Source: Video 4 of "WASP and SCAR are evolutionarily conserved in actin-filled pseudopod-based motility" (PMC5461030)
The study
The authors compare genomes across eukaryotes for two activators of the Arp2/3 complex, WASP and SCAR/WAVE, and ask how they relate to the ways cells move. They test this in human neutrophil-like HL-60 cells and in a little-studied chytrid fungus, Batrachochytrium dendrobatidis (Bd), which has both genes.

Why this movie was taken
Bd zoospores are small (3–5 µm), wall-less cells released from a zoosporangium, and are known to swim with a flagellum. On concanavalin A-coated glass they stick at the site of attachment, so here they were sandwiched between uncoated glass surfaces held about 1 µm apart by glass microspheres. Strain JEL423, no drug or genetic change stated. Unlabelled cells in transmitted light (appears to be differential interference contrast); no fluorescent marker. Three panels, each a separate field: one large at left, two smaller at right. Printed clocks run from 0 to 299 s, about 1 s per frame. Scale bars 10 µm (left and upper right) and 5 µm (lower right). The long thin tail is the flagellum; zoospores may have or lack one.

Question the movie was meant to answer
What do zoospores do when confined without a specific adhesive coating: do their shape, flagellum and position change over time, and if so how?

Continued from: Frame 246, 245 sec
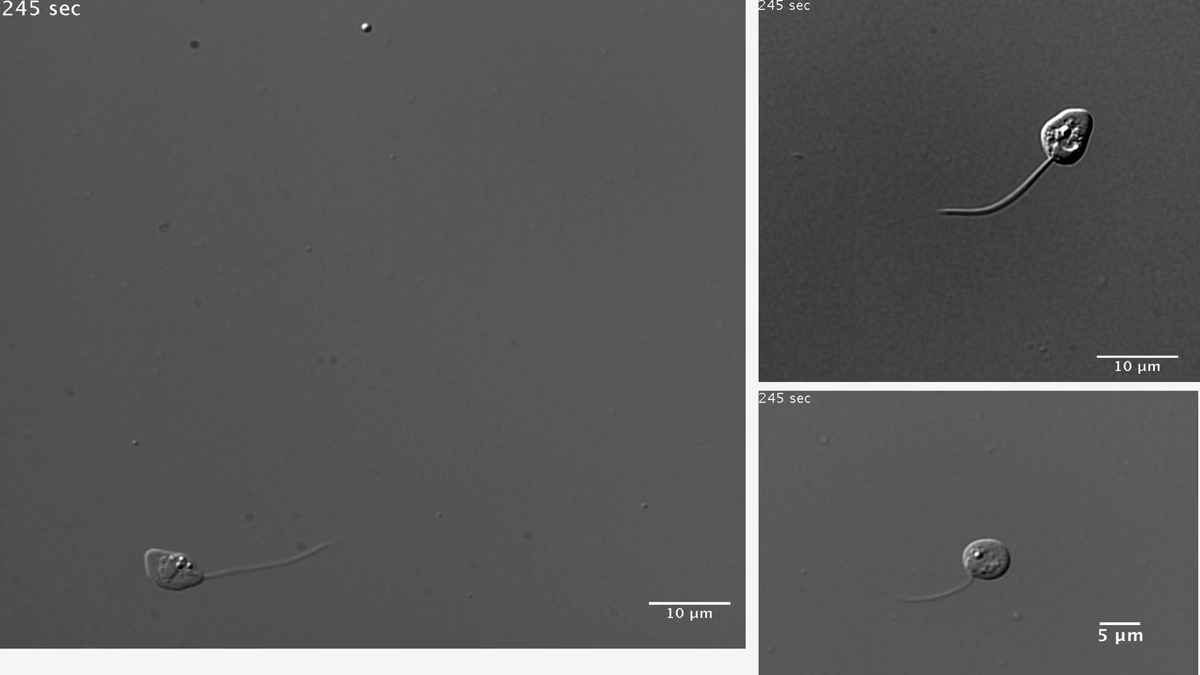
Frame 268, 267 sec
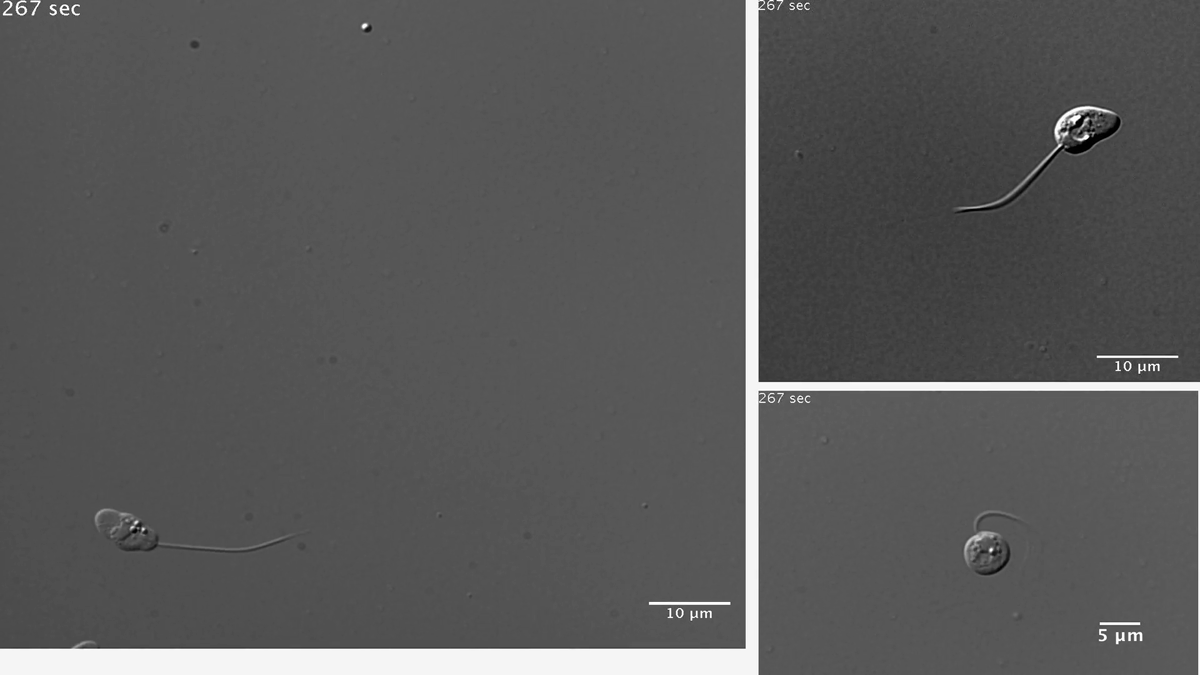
The lower-right zoospore has gone back to spinning, so its loss of polarity was again followed by rotation. Its flagellar base and bright granule keep nearly the same angle to each other as both circle the lobeless disc, slowly at first and then at about one turn every 4–5 s from 250 s, so the whole cell turns, while its centre shifts only about 1 µm. Without a leading lobe, it probably has too little grip to resist off-axis flagellar thrust.

In the large field, the crawler pushes a narrow lobe sharply sideways at 247–252 s, then swings its front back across a waist by 256 s. Its flagellar base nearly stalls during this turn, then advances about 5 µm in 11 s (27 µm/min) as the body lengthens and a new rounded lobe forms. Some turns therefore slow travel, whereas others barely did; rear retraction probably waits until one front dominates. Part of another cell enters the field by 267 s, its identity unclear.

The upper-right cell alternates between angular and pointed fronts before extending a tapered lobe. Its base follows about 2 µm, only modest coupling.

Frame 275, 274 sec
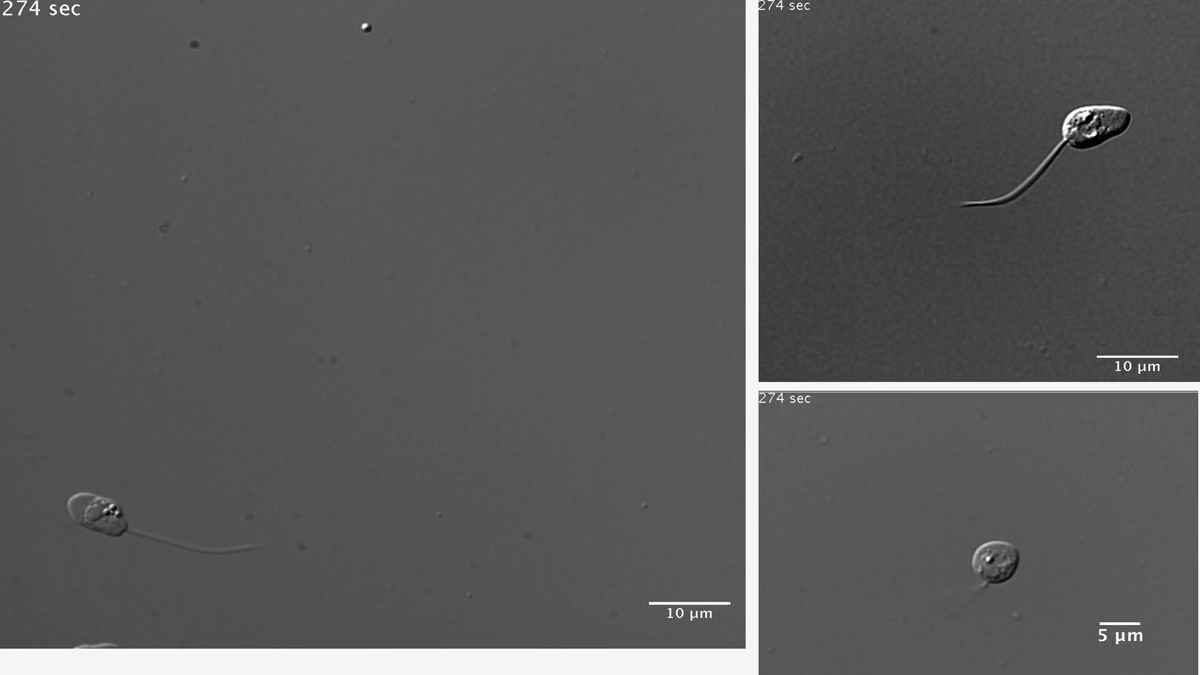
The lower-right zoospore keeps spinning at about one turn per 5 s, if none are missed. Its granule and flagellar base circle together in the same direction, and the same orientations recur at 267 and 272 s, then at 268 and 273 s. The flagellum trails behind the moving base, again fitting off-axis, probably dynein-driven thrust. The disc drifts only about 1.5 µm. By 274 s its edge is slightly angular, perhaps a new protrusion beginning, as before its earlier recovery.

In the large field, the crawler holds one heading, its broad, smooth front and flagellar base both advancing about 4 µm (roughly 35 µm/min, among its fastest). With no competing front, protrusion and rear retraction are matched, supporting the idea that retraction works best behind one dominant lobe.

The upper-right cell now fits this too: it keeps its tapered lobe, and front, base and flagellum all move just over 1 µm (10 µm/min), the flagellum keeping its curve as if towed.

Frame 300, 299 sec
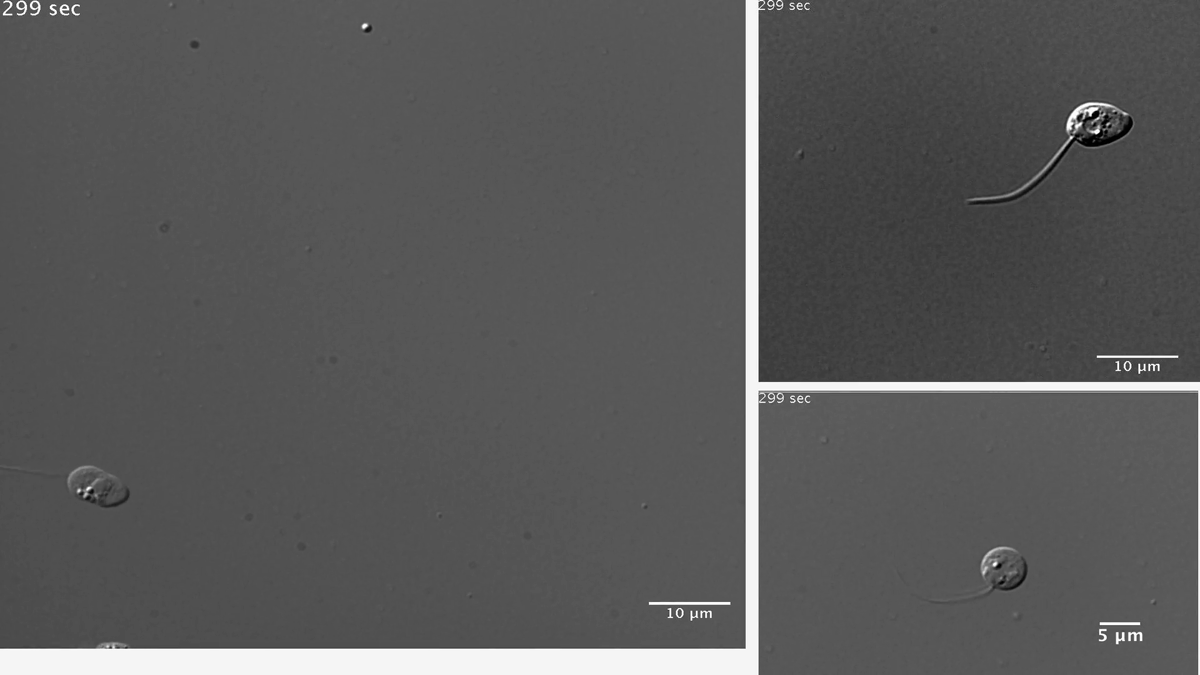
The large field's crawler makes a U-turn without crawling flagellum-first: its front shifts from one flank to the next, from 278 s on, until by 299 s a smooth lobe across a waist leads almost opposite to its old heading. The flagellar base moves to the new rear, the flagellum swinging behind, while the body's net shift is only about 3.5 µm. Flagellum and front probably stay tied to one polarity axis, which successive protrusions turn.

The lower-right cell's slight angularity did precede a lobe. From 279 s it is oblong, and at 282–286 s a smooth lobe stands opposite the flagellum. Rotation slows to about a third of its former rate while the lobe is out, roughly 20° instead of 60° per second, but does not stop: lobe, granule and flagellum turn together. The cell is a disc again by about 292 s, and from 293 to 299 s it spins through nearly a full turn. Its net shift is near 1 µm. A lobe therefore seems to brake the spin, yet this brief one does not restore travel; protrusion probably must persist to gain full grip.

The upper-right cell absorbs its tapered lobe into a plump body with a small pointed tip, its base moving only about 1 µm. All three cells still have their flagella, so amoeboid crawling here does not require losing them.

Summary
Confined Bd zoospores crawl like amoebae while keeping their flagella. A smooth lobe extends, granular contents fill it, and the rear and flagellum follow; friction with both glass surfaces probably supplies grip, and one thread left on a fixed spot (71–90 s) hints at local sticking. All four cells were already reshaping by 13 s. The large field's upper cell averaged 25 µm/min over a path of about 125 µm and ended nearly 80 µm from its start. It turned by raising lobes on its flank (53, 126–129, 220–228 s), sometimes slowing as it did, and made a U-turn at 278–299 s. Its neighbour crawled about 30 µm by 111 s, then left view. The upper-right cell reshaped constantly but moved only about 18 µm overall, mostly in short bursts (for example 129–141 s). The lower-right cell switched modes: it crawled until about 89 s, rounded by 92 s, spun from 98 s to about 146 s, then held a front-rear axis, with a clear lobe by 206 s, and rounded and spun again from 245 s. Branched actin probably drives the lobes, as pseudopod actin in the chytrid Spizellomyces suggests (PMC7213984), but pressure-driven blebs remain possible without a marker.

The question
Yes: shape, position and flagellar behaviour all change. The movie answers this clearly for these cells. Lobes form and are absorbed within seconds (13, 53, 111 s), and two cells travel many body lengths (large field, 0, 53 and 111 s). They advance against loose particles' early drift, and fixed debris stays put, so flow or stage movement cannot explain it. The lower-right cell crawled against its local flow before 89 s but moved with it afterwards, so its later, slower advance is less clear evidence. Flagella trail but beat intermittently (9–16, 53, 80 s), even looping past the front (196 s); crawling continues at similar speed when the flagellum is still. No followed cell is seen to lose one. The mechanism is only partly answered: neither Arp2/3 nor actin is visible or perturbed, adhesion is not measured, and there is no coated-glass comparison here. Four cells cannot show how common each behaviour is.

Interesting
1. The lower-right cell spins at roughly 60–85° per second as a disc, twice after losing its front. Spinning nearly stopped by 146 s as a pointed end returned, although the flagellum still beat, and a brief lobe at 279–286 s slowed it to about a third. A persistent lobe may supply grip that resists flagellar torque. The association is fairly certain in this one cell, the cause much less so. Faster imaging with traction or interference-reflection microscopy, plus blocking the flagellum or actin separately, would test it.

2. The upper-right cell makes fronts almost continuously yet moves little, travelling better when one lobe persists (129–141, 267–274 s). The large field's crawler likewise slows during some turns (220–225, 245–254 s). Protrusion may need a single winner before the rear retracts. I am moderately confident of the pattern; differences in gap height or local sticking could also explain it. Actin and myosin markers at controlled gap heights would help.

3. The flagellar base stays at the rear of a crawling cell through turns, even the U-turn (278–299 s). Its basal body or microtubules may mark the rear, or the flagellum may simply be dragged there. The pattern is clear, the cause uncertain. Deflagellated cells or microtubule drugs, with basal-body tracking, could separate these.

